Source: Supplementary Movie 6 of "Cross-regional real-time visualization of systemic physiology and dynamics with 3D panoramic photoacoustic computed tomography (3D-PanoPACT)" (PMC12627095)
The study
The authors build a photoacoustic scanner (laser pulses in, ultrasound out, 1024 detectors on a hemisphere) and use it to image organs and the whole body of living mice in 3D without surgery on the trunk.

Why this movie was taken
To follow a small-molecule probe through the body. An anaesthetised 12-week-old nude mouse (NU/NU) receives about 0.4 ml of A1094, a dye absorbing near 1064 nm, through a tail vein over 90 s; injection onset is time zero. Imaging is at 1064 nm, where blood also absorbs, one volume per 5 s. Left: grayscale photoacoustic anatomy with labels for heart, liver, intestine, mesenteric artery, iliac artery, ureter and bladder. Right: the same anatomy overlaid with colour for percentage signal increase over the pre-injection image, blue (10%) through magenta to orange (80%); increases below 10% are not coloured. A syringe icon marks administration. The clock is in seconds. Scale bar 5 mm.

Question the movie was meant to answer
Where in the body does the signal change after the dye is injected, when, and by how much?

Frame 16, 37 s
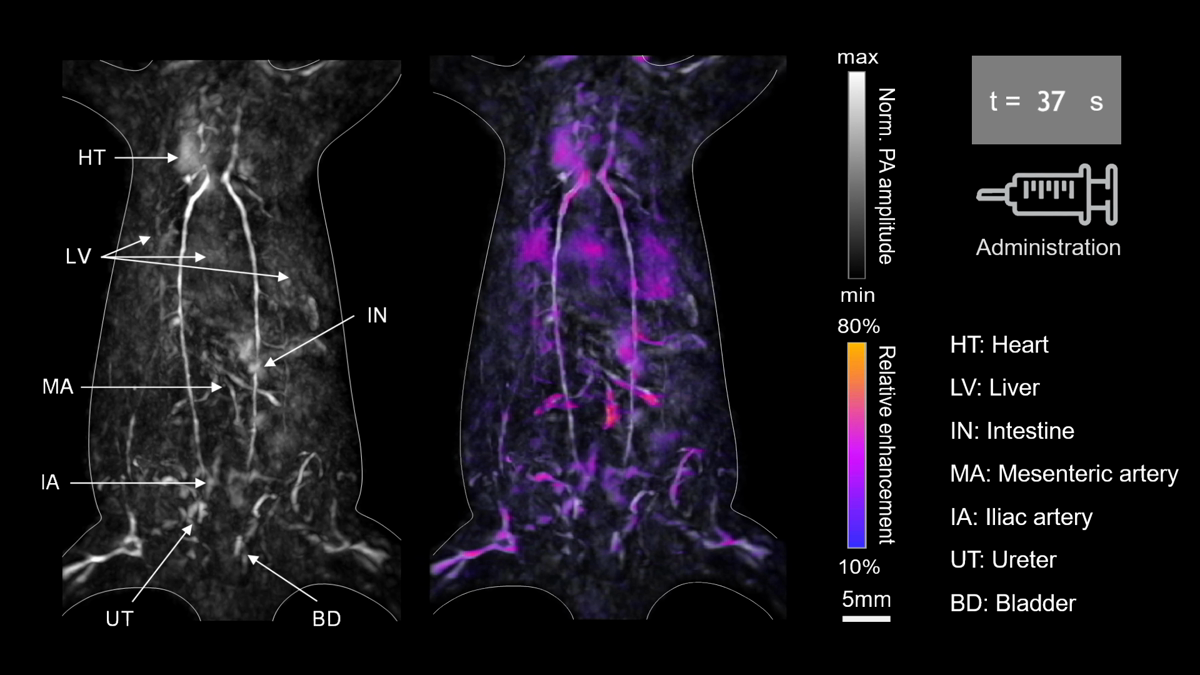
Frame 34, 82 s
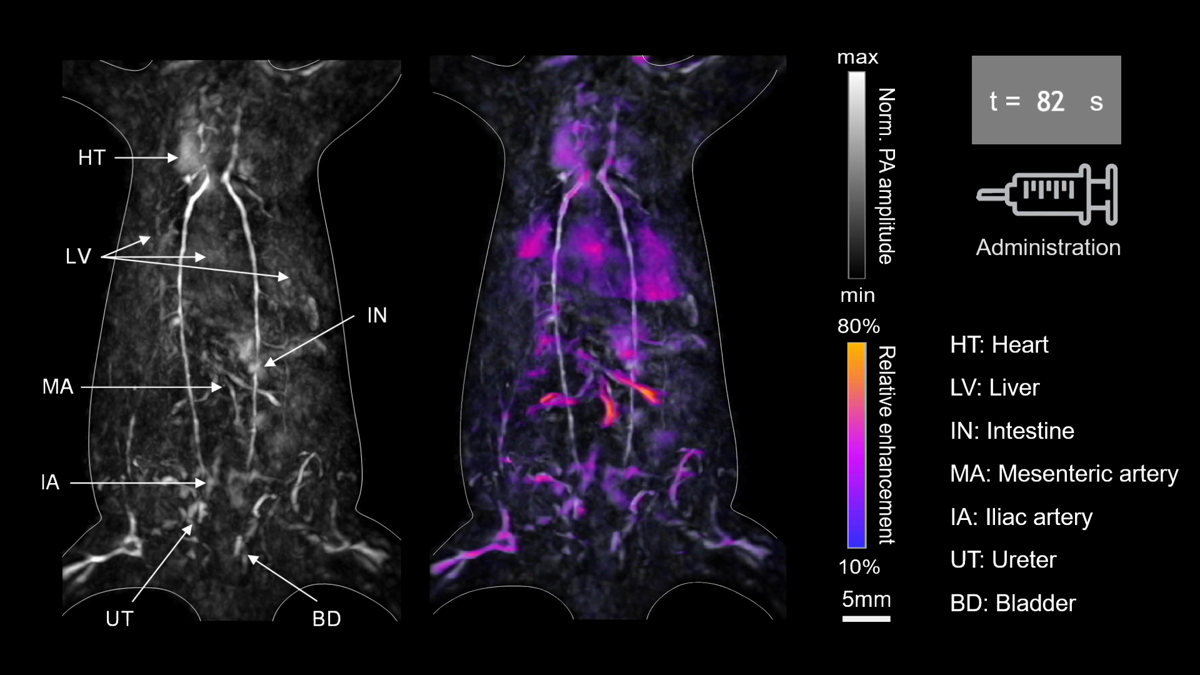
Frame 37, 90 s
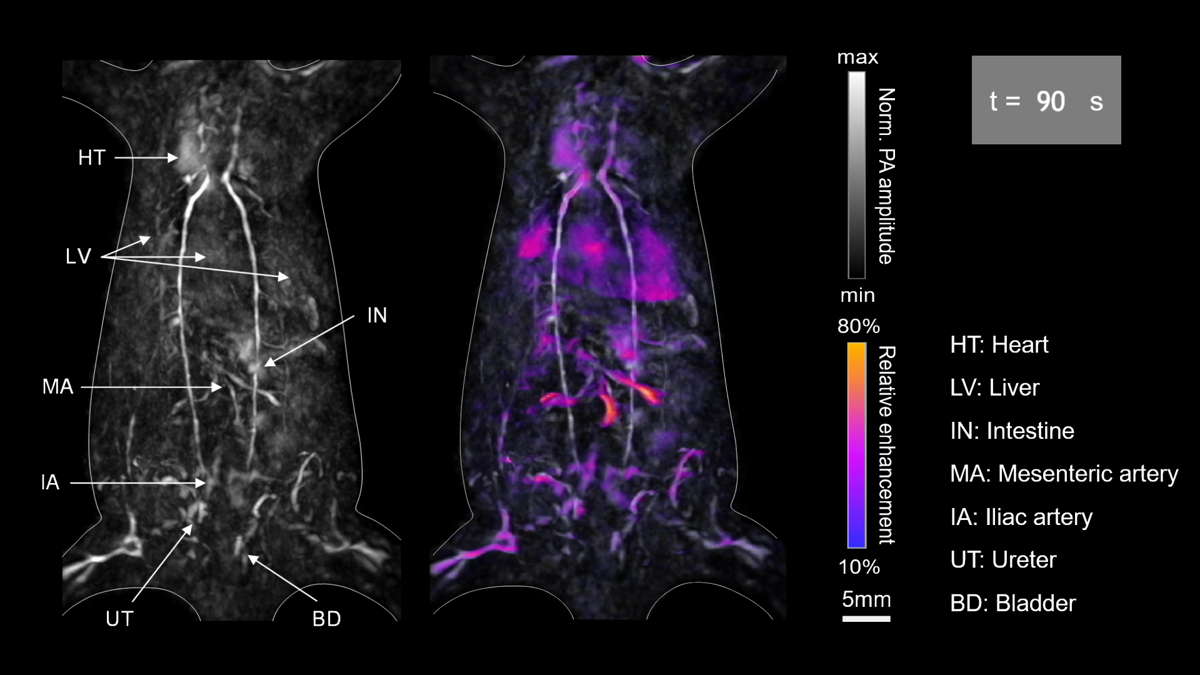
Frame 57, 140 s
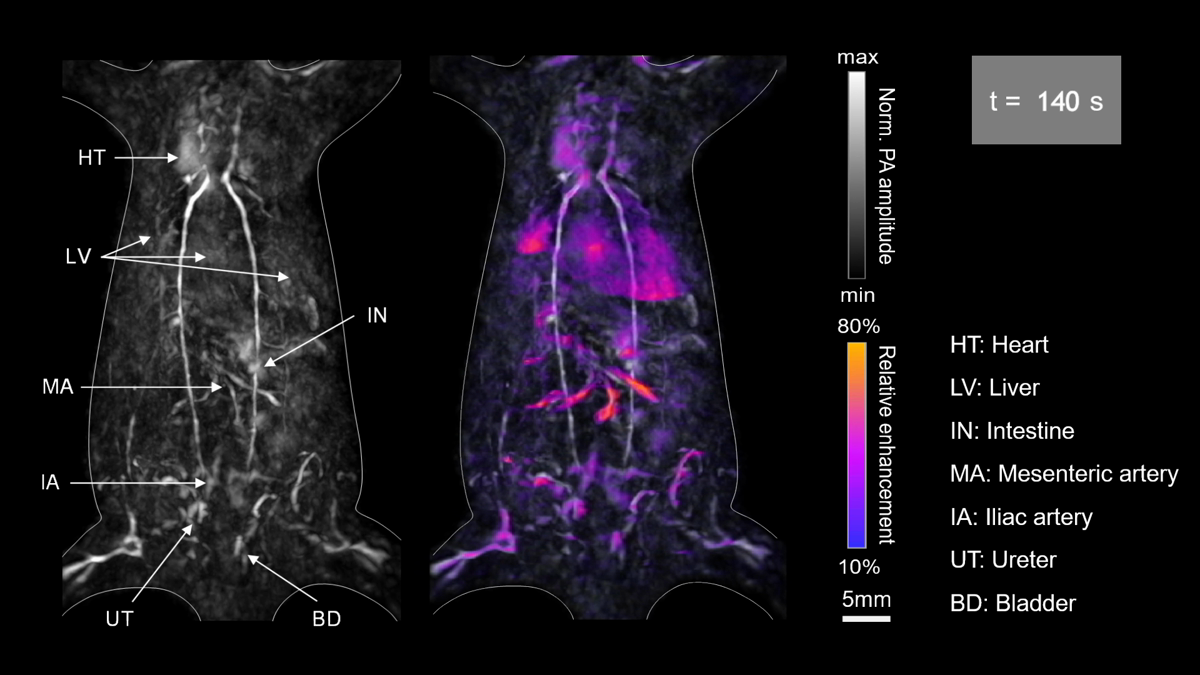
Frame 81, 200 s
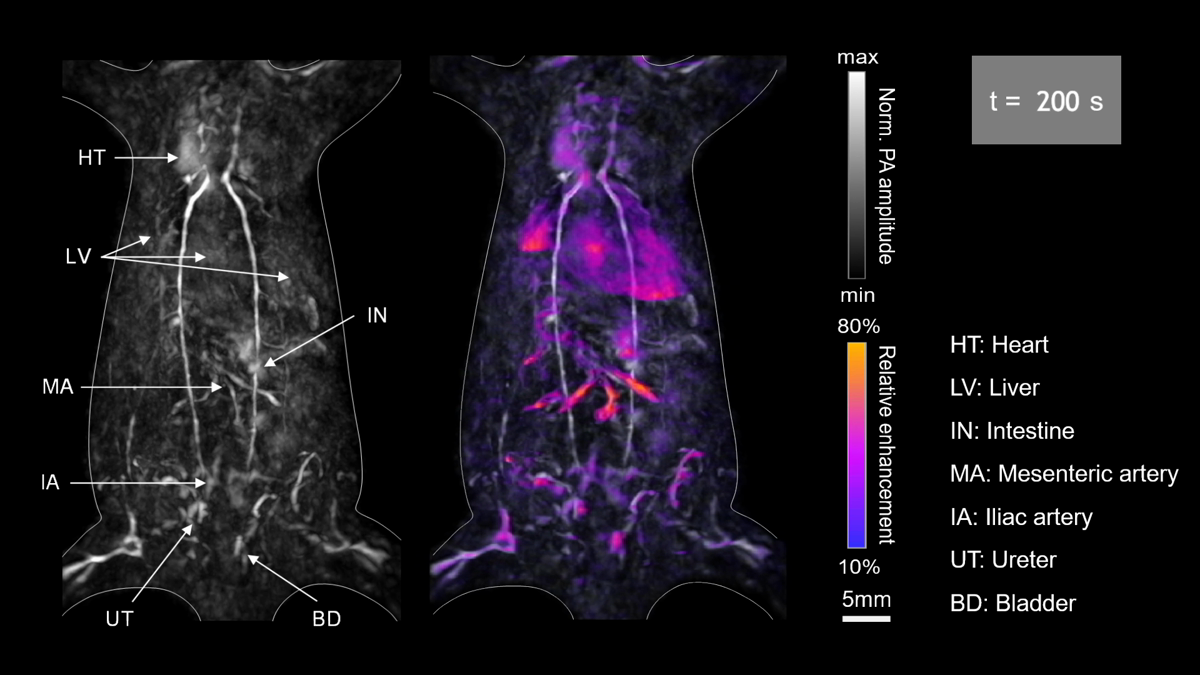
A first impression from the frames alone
Mesenteric segments reach about twice the heart's percentage enhancement, perhaps because some are veins. Several mesenteric segments reach about 70% while heart blood stays near 33%. Well-mixed dye should give similar percentage gains in vessels with similar blood. At 1064 nm, deoxyhaemoglobin absorbs less than oxyhaemoglobin, so the same dye concentration gives a larger percentage gain over a dim venous baseline. Inference: the hottest segments may include mesenteric veins beside the labelled artery, making the percentage map partly a readout of oxygenation. Dilation, higher flow or displacement from the baseline image are alternatives.

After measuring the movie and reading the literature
Gut vessels brighten twice the heart; cause open
After dye injection several gut vessels show about twice the heart's percentage brightening; gut movement distorts the colour map but does not remove the excess, and this single-colour movie cannot tell whether the vessels are veins or the heart simply reads too low.

The first reader saw gut vessels brighten twice as much as heart blood and wondered whether some were veins. In this one movie the excess is present, but its cause cannot be tested: there is no second wavelength, no absolute amplitude, no depth and no vessel identity.

Reading percentage from hue, the heart stays at 28-30% while the central mesenteric branch rises from 27% to 54% by 90 s and remains at 51-57%; the hottest gut pixels reach 61-67%. Measured on each vessel's pre-injection line, three of four mesenteric segments exceed 1.5 times the heart (80, 63 and 52 of 80 volumes); the fourth never does, nor do two straight trunk vessels and a pelvic vessel.

Movement was the obvious suspect. Gut vessels shift: one coloured band travels about 1 mm across a vessel 0.6 mm wide, and the Methods use only rigid registration before dividing by the baseline. A simulated 0.3 mm shift makes about half the vessel pixels read above 50%. But the deciding test went the other way. When band and baseline vessel coincide within 0.1 mm, the three segments still read 53-59%, and peak values fall as the offset grows. In-plane movement therefore distorts the map, causing the sudden local losses and shifts, without accounting for most of the excess. Movement in depth remains untested. Label-free breathing also creates false enhancement, but as much in the upper abdomen as in the gut.

The heart value is suspect. It is 28% at time zero and does not follow the injection, while the paper's curve starts at zero and peaks near 14%; the paper's iliac artery reaches 51%. A heart reading diluted by tissue is my leading, inferred explanation, at about even odds. It is incomplete, because trunk vessels read only 21-22%.

The venous idea stays open. With assumed haemoglobin ratios, blood near 50% saturated would give 1.6-2.0 times the gain, at 70% only 1.3-1.4; normoxic portal blood may be near the lower value. It cannot give the paper's 4.4-fold difference.

The paper plots the excess and offers coronary supply and liver-gut circulation as reasons. Its tube validation contains no blood, and its gating figure does not measure gut drift. The nearest other study tracked the same dye in aorta and portal vein but, in the text I read, compared timing rather than size. Two-wavelength baseline imaging with vessel tracking would decide it.

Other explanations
1. Displacement from the baseline image as the main cause: about 20%. My own test came out against it. It predicts lower values when aligned; instead peak enhancement falls with offset in all four mesenteric segments (r -0.33 to -0.74), and 3 of 4 stay at 53-59% when aligned. For: a 0.3 mm shift with uniform 30% gain puts 44-58% of vessel pixels above 50% in simulation; colour bands travel; hot values extend off the vessel, where they are about as hot (45-49%) as on it (46-53%); rigid registration only. Against also: unsmoothed simulation predicts values far above 80%, not seen. Depth displacement is untested.
2. Veins with dim baseline: main cause about 15%, contributor about 30%. For: HbO2 exceeds Hb near 1064 nm; assumed Hb/HbO2 ratios 0-0.2 give 1.6-2.0x at 50% saturation, and a cited normoxic rat portal value is ~53%, so the movie's 1.9x is reachable; segments are wide (0.6 mm). Against: 1.3-1.4x at 70%; cannot reach the paper's 4.4x (61/14); iliac artery also ~51%. The two low trunk vessels (21%) would count against it only if they are veins. Inspired oxygen is not given in the passages read.
3. Dilation or flow: about 10%. Coloured bands 10-22 px against 6-11 px baseline width, but smoothing and movement widen bands too.
4. Delayed portal passage or liver-gut cycling (authors' idea): about 5%. The gut rise is later than the heart's.

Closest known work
- PMC12627095 (source, opened): same data, reports the excess, different explanation.
- PMC11528052 (opened): nearest other paper. Same dye and wavelength, nude mice, same RE formula; aorta Tmax 5.4 s, portal vein 41 s; outliers from breathing filtered, fluence corrected. Passages read give no RE maximum for either vessel and no test of baseline saturation; its figure was not viewed.
- PMC6588010 (opened): MRI saturation in mouse portal vein; no dye.
- PMC7529630 (opened): bowel peristalsis misregisters subtraction angiography in patients.
What is left: only that the excess survives in-plane alignment in 3 of 4 segments of one movie. The oxygenation reading is an untested idea.

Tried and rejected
- Displacement as the main cause, my first reading: narrowed after a check. The -0.86 correlation means enhancement on the line is highest when aligned, which I had counted only in favour.
- Most hot pixels lie off the baseline vessel: depends on the mask, 53-72% with no widening, 22-43% after 2 px.
- Movie 5 control: 38% of bright mesenteric pixels exceed 50% false enhancement against 16% in upper thorax, but also 38% in upper abdomen and 26% in pelvis, so not specific to gut; ungated, depth-coded.
- Pelvic vessel: colour stays >4 px from its line in 80/80 volumes with steady 36% peak, so a persistent offset does not by itself make 60%, or the line was misplaced.
- About half of frame steps are near-duplicates; volumes are autocorrelated.
- Left panel is essentially static, so no absolute amplitude. Panel registration is moderate (r=0.72), residual under 1 px by fit.

